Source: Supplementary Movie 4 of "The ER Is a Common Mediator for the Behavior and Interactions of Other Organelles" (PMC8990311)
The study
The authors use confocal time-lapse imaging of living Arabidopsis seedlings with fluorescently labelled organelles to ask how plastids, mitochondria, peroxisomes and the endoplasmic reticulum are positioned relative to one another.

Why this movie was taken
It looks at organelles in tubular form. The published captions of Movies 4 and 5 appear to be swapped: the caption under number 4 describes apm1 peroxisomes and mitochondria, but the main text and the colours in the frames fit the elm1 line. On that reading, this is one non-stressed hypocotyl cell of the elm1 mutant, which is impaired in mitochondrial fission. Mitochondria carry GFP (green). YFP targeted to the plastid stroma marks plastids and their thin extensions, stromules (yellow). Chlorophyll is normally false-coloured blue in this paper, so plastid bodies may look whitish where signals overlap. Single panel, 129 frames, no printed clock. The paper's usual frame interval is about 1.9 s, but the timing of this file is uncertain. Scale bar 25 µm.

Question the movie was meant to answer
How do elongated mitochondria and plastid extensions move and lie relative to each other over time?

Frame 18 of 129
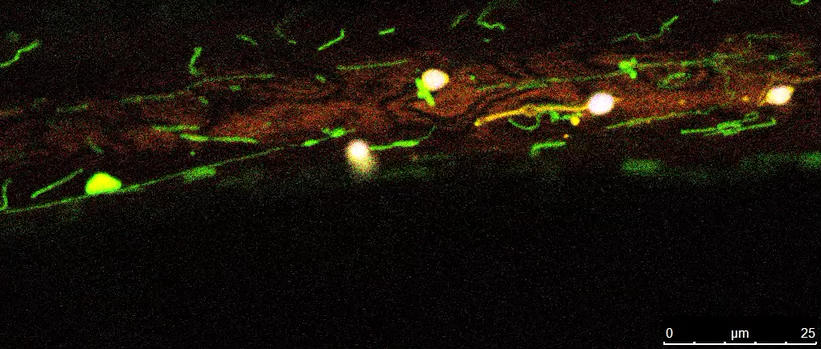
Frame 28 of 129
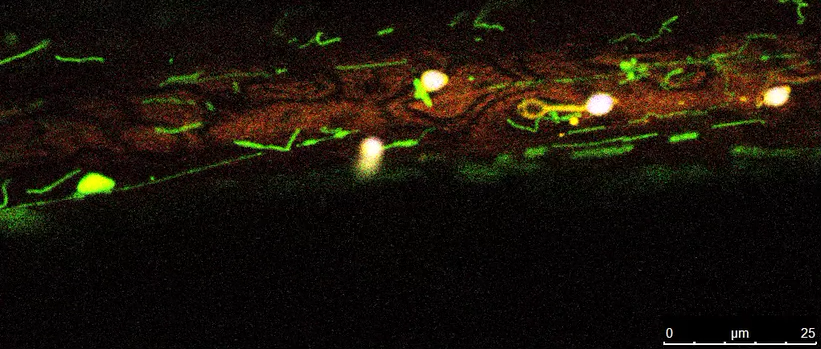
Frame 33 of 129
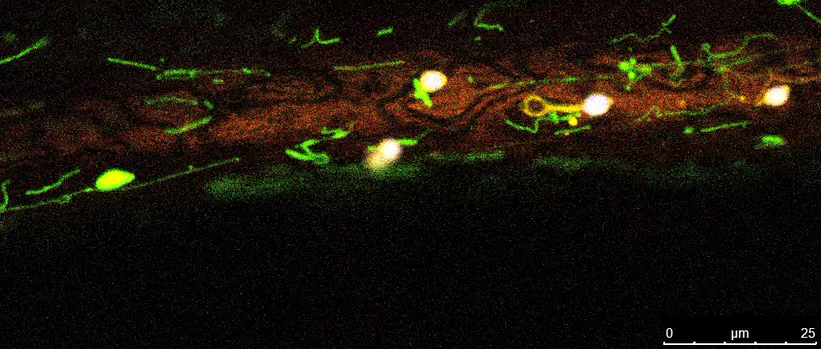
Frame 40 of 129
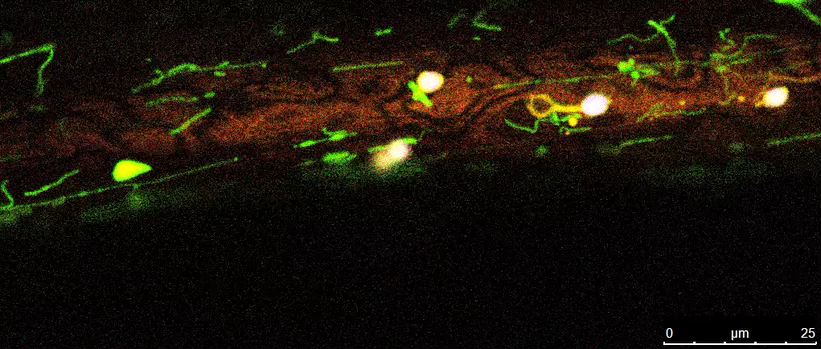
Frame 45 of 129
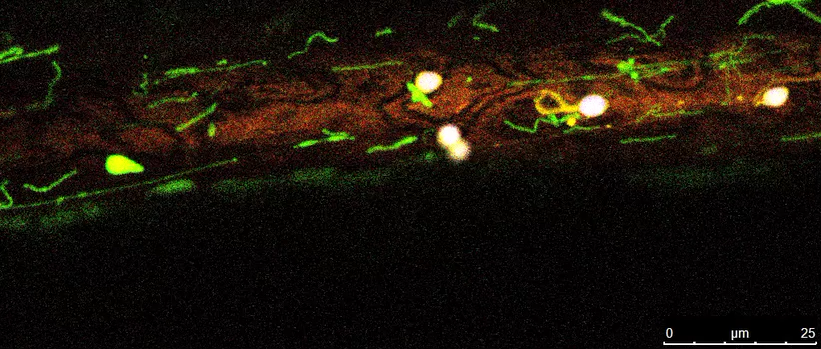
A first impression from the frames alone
A retracting stromule opens an eyelet partway along its length, and the eyelet becomes a loop that lasts to the end. Seen: the stromule shortens while a small opening appears well behind its tip (about frame 18). The tip then withdraws into this opening, leaving a ring about 4 µm wide. The neck later almost disappears (about frame 51), yet the loop stays open, touching its plastid and changing outline, for the remaining frames. Simple shortening, or curling from the tip, would not put the first opening behind the tip. Known: stromule bends and retraction elsewhere follow ER contacts (PMC10726010). Inference: the envelope may fold around an anchor, wrap an unlabelled organelle, fuse to itself, or widen into a flattened sac seen edge-on. The loop may store surplus envelope that the plastid does not reabsorb.

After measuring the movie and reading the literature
A retracting plastid tube gathers into a loop
As one long thin extension of a plant plastid was pulled back, it opened an eyelet partway along its length, its tip collapsed into that eyelet, and the resulting ring stayed beside the plastid to the end of the recording.

The sequence is real but rests on one stromule in one cell, and what the ring is made of cannot be decided from this movie. The deciding tests, z-stacks, an envelope marker and bleaching one point of the ring, cannot be run here. The substitute, comparing brightness of the ring's two limbs with the undivided tube, gave mixed answers.

Plastids put out thin stroma-filled tubes, stromules, which extend and withdraw. This one is about 23 µm long. From frame 17 to 20 its tip moves back about 17 pixels (2.8 µm) per frame. Signal swells partway along at frame 17, the tube becomes double there at 18, and at 19 there is a clear ring with a tail beyond it. The tail collapses into the ring. The neck shortens from 52 pixels to nothing by about frame 58, while the ring's perimeter grows from 49 to about 81 pixels. The ring, about 4 µm across, stays against the plastid to frame 129. A small gap behind the tip existed from about frame 5, so the eyelet is not the first irregularity.

Folding or curling of a slack tube is slightly favoured. In red, the two limbs together carry 1.5-2.3 times the neck's signal in 5 of 5 frames. At frame 20, 81-103% of the earlier tube length can be found if the limbs are tubules, against about 59% for a single strand. Against it, the green channel gives about 1 in 3 of 5 frames, the upper limb is much dimmer than the lower, and the eyelet sits on the tube's axis. A flattened sac or ribbon with a hole is the close rival. Its best support, later filling of the ring, mostly disappears when the same place is measured before the ring arrives. Wrapping, fusion and envelope storage are untested.

No ring was seen in 16 sampled frames each of Videos 1, 3 and 8, 0 of 3, where the label and genotype differ. One green peroxisome tubule in Video 5 carries similar lasting loops.

The authors' Figure 2B pictures eyelet, keyhole and final ring, but the passages read say only that the stromule behaves independently and changes shape. The nearest paper opened mentions a stromule looped onto its plastid after actin disruption. Gunning's 2005 study could not be read. What is left as new is the measured order of events in one untreated cell.

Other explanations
1. Local dilation, flattened sac or fenestrated ribbon with thick rims (about 35%). For: axial eyelet; signal swells at the site one frame before the hole; green limb sum near 1 in 3 of 5 frames; unequal limbs; swollen mitochondria in Video_8 show bright outlines with dim centres. Against: no stroma detectable in the centre at frames 22-46, and later filling is mostly background; red limb sum above 1.
2. Wrapping or snagging on an unlabelled organelle (about 12%). For: roundness, persistence. Against: the hole grows as the neck shortens; no object seen; untested.
3. Envelope fusion into a closed ring (about 5%). Continuity untested; later fusion cannot be excluded.
4. A separate structure overlying the stromule, or a focus artefact (about 3%). Against: nothing travels in, and tail, ring and neck move as one. A bent tubule crossing itself in projection is the favoured reading, not a rival; it would refute the first reader's sac and fusion ideas.
5. Storage of surplus envelope: a functional guess, untested.

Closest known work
Nearest opened: PMC5815851 (passages; figure not viewed). A legend notes a 'stromule in a loop attached to the plastid body' after cytochalasin D, and retracting stromules pause at actin. Same: end state. Differs: drug-treated N. benthamiana, one static remark. Left as new: order of events in an untreated cell, measured (1 case).
PMC10726010 (passages): quick retraction when an ER contact breaks, hooked shapes with ER. No closed eyelet found.
PMC4719081 (passages): non-photosynthetic plastids form lobes, knobs and loops. No time course.
PMC11094753 (passages): stromules extend, branch, kink and retract. No loop found.
Gunning 2005 (retraction, tensioning, anchoring, tip-shedding): cited in those papers, searched for, not available, unread; the likeliest place for a prior description.

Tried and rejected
Ridge tracing and threshold segmentation jumped to neighbours; conservation of total YFP is therefore not established. The later filling of the ring, which I first took as support for a disc or cup, mostly fails the fixed-place background control. My first statement that each limb is nearly as bright as the undivided tube is withdrawn: fitted limbs are unequal. The red background texture drifts about 11-18 px over the movie, too slowly to make a ring in two frames. Bleaching: wall peak 189 at frame 19, 201 at 127. First crops missed the ring. The frame interval is uncertain, so durations are in frames.

